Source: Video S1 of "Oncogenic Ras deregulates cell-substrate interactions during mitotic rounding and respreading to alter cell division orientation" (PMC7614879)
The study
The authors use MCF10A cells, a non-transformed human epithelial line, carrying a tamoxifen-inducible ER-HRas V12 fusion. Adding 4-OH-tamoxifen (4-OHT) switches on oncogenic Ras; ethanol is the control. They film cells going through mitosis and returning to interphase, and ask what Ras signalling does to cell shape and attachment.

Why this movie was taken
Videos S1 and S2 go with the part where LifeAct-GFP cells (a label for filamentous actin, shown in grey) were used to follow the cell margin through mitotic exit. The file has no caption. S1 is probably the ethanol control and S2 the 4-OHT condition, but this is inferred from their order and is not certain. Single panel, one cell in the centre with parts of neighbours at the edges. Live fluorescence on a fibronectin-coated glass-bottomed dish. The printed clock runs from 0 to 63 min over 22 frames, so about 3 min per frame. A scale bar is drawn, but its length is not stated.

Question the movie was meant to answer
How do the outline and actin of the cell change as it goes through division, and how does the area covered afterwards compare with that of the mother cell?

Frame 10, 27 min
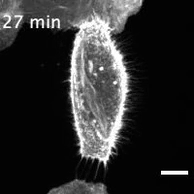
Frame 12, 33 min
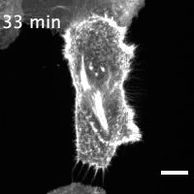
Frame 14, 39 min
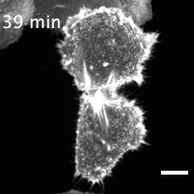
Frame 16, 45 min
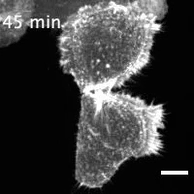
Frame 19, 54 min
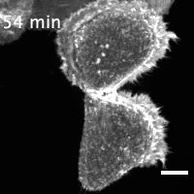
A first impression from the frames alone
An actin punctum appears to hold its place from metaphase-like stage through cytokinesis and respreading. Seen: a small LifeAct punctum in the mother's upper half at about 21 min can be matched frame by frame to one in the upper daughter at 63 min. It shifts only about a sixth of the scale bar, while the margins around it move by a scale bar or more. Companion puncta join by 45-51 min to form a short row, fixed to within a pixel or two from 54 to 63 min. Known: most focal adhesions disassemble in mitosis, although integrin-based contacts that persist through division are reported, and the reticular type is described as lacking F-actin. Inference: an actin-bearing, matrix-anchored site may survive division and act as a positional memory or seed for new adhesions. Podosome-like structures, or actin at clathrin plaques, are alternatives. Identity across 3 min gaps is not proven.

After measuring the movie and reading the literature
One actin dot's place persists through division
In one dividing human breast epithelial cell, one of four followed actin spots is seen at nearly the same place before and after the cell splits, but it almost vanishes halfway, and the film cannot show whether it is attached to the dish.

What cannot be tested comes first: whether the dot touches the dish, what it is made of besides actin, and what happens between 3 min frames. There is no adhesion marker, no height information and no usable substrate mark after 30 min. The claim kept is narrow: in one control MCF10A cell, one of four followed actin dots is found at nearly the same image position before and after division, with a near-gap between.

That dot lies 4.9 px, under a fifth of the scale bar, from its starting point 42 min later, and from 54 to 63 min it and three companions stay within about 1.4 px. At 36 min, during furrowing, its blob response falls from 66 to 11 and its contrast from 102 to 21, only the 82nd percentile of random interior points, while two neighbours stay bright. It returns within about 1-2 px. A random point finds an equally bright spot that close 9% of the time, and a faint bump remains, so dimming and replacement are both open.

The other three dots are lost by about 54 min. The later row is not seen to split from the surviving dot; its members emerge 11-28 px away.

A shuffled-position test gives a mixed answer. Spots at 30-33 min match spots at 48 min within 5 px more than chance (3 of 3, P 0.02-0.03, uncorrected), which favours some site retention. To 63 min the match is not significant (2 of 3 from 33 min, P=0.09; 1 of 3 from 30 min, P=0.47), with few spots and low power. The test does detect the stable late row.

Stillness is less telling than it looks. The nearer margin ends where it began, though the right one advances 23 px, and interior speckle also correlates best near zero shift. Debris and retraction fibres disagree about drift.

In Video S2, the Ras cell, early persistence is detected but metaphase spots do not match post-division spots beyond chance. It rounds and blebs strongly, so it is a poor match. Stills of a Ras+MEKi cell hint at groups kept for 24 min, untracked.

The supplement shows this same cell as a maximum projection, so 'basal' is an assumption. Figs 1, S1 and S3 and the passages read do not discuss the dots. The nearest paper shows integrin scaffolds kept through mitosis and reused by daughters.

Best reading: ordinary actin patches turning over, one site re-lit or re-occupied where the cell moves little. Anchoring and positional memory remain inference.

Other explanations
1. Matrix-anchored site that loses most of its actin at furrowing and regains it. For: residual bump, smooth path, above-chance matches to 48 min, published integrin scaffolds kept through mitosis. Against: no substrate reference after f11, probable maximum projection, no adhesion marker, 3 of 4 spots lost, no significant match to 63 min; the two metaphase LifeAct cells in Fig S3B, lower half only, show an actin-poor centre without obvious bright puncta (one image per condition, rounder cells). About 0.2.
2. Actin-coated vesicle or organelle-linked patch, or an apical spot. For: height unknown; B moves about 13 px over f1-f8. Against: sub-2 px stability of the late row. About 0.12.
3. Compression or display artefact. For: heavy compression, clipped greys, dark-background correlation 0.15. Against: most fitted spot widths 2.3-3.3 px (the f13 fit failed, 0.9 px), high contrast, spots visible in the published still. About 0.03.

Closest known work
NEAREST: PMC10920918 (opened, passages): in C2C12 cells clathrin stays at alphaV-beta5 adhesions within the small area still attached after mitotic rounding; adhesion sites of retraction fibres persist and gain paxillin when daughters respread. It says reticular adhesions/plaques 'contain actin and actin regulators', which weakens the reader's premise. Same: sites kept through division. Differs: integrin and clathrin are followed there. Left as new here: only a LifeAct spot in a cell body that dims at furrowing and reappears, 1 spot in 1 cell.
PMC4949487 (opened, passages): mitotic focal adhesions control furrow symmetry in HeLa/MDCK; no actin punctum followed in the passages read.
PMC5708734 (opened, passages): Lifeact-marked cortical actin clusters that transiently recruit podosomal proteins; sub-micron, no mitosis in the passages read.
PMC5511353 (opened, passages): actin at clathrin plaques; no division in the passages read.
PMC6122981 (opened, passages): adhesions disassemble before mitosis; background.
PMC10225744, PMC10104879: abstract openings only.

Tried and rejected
Backward tracking of A before f8: runs along a stress fibre with weak response (13-42), not trusted. Spot B as candidate: moves and disappears. Registering to debris or retraction fibres: they disagree, and fibres stop matching after f10-f11. Splitting of A as source of the row: not seen. S2 linking with a 4.5 px gate is permissive, yet no linked metaphase spot passes f17; the offset-null test was added for this reason. Positional memory to 63 min in S1: not significant, though few spots (3-6) give low power. Searches for actin puncta kept through mitosis, podosomes in mitosis and MCF10A puncta gave no direct match.
Tests needed but not possible here: z position, adhesion marker, intervals under 3 min, substrate fiducial, more control cells.

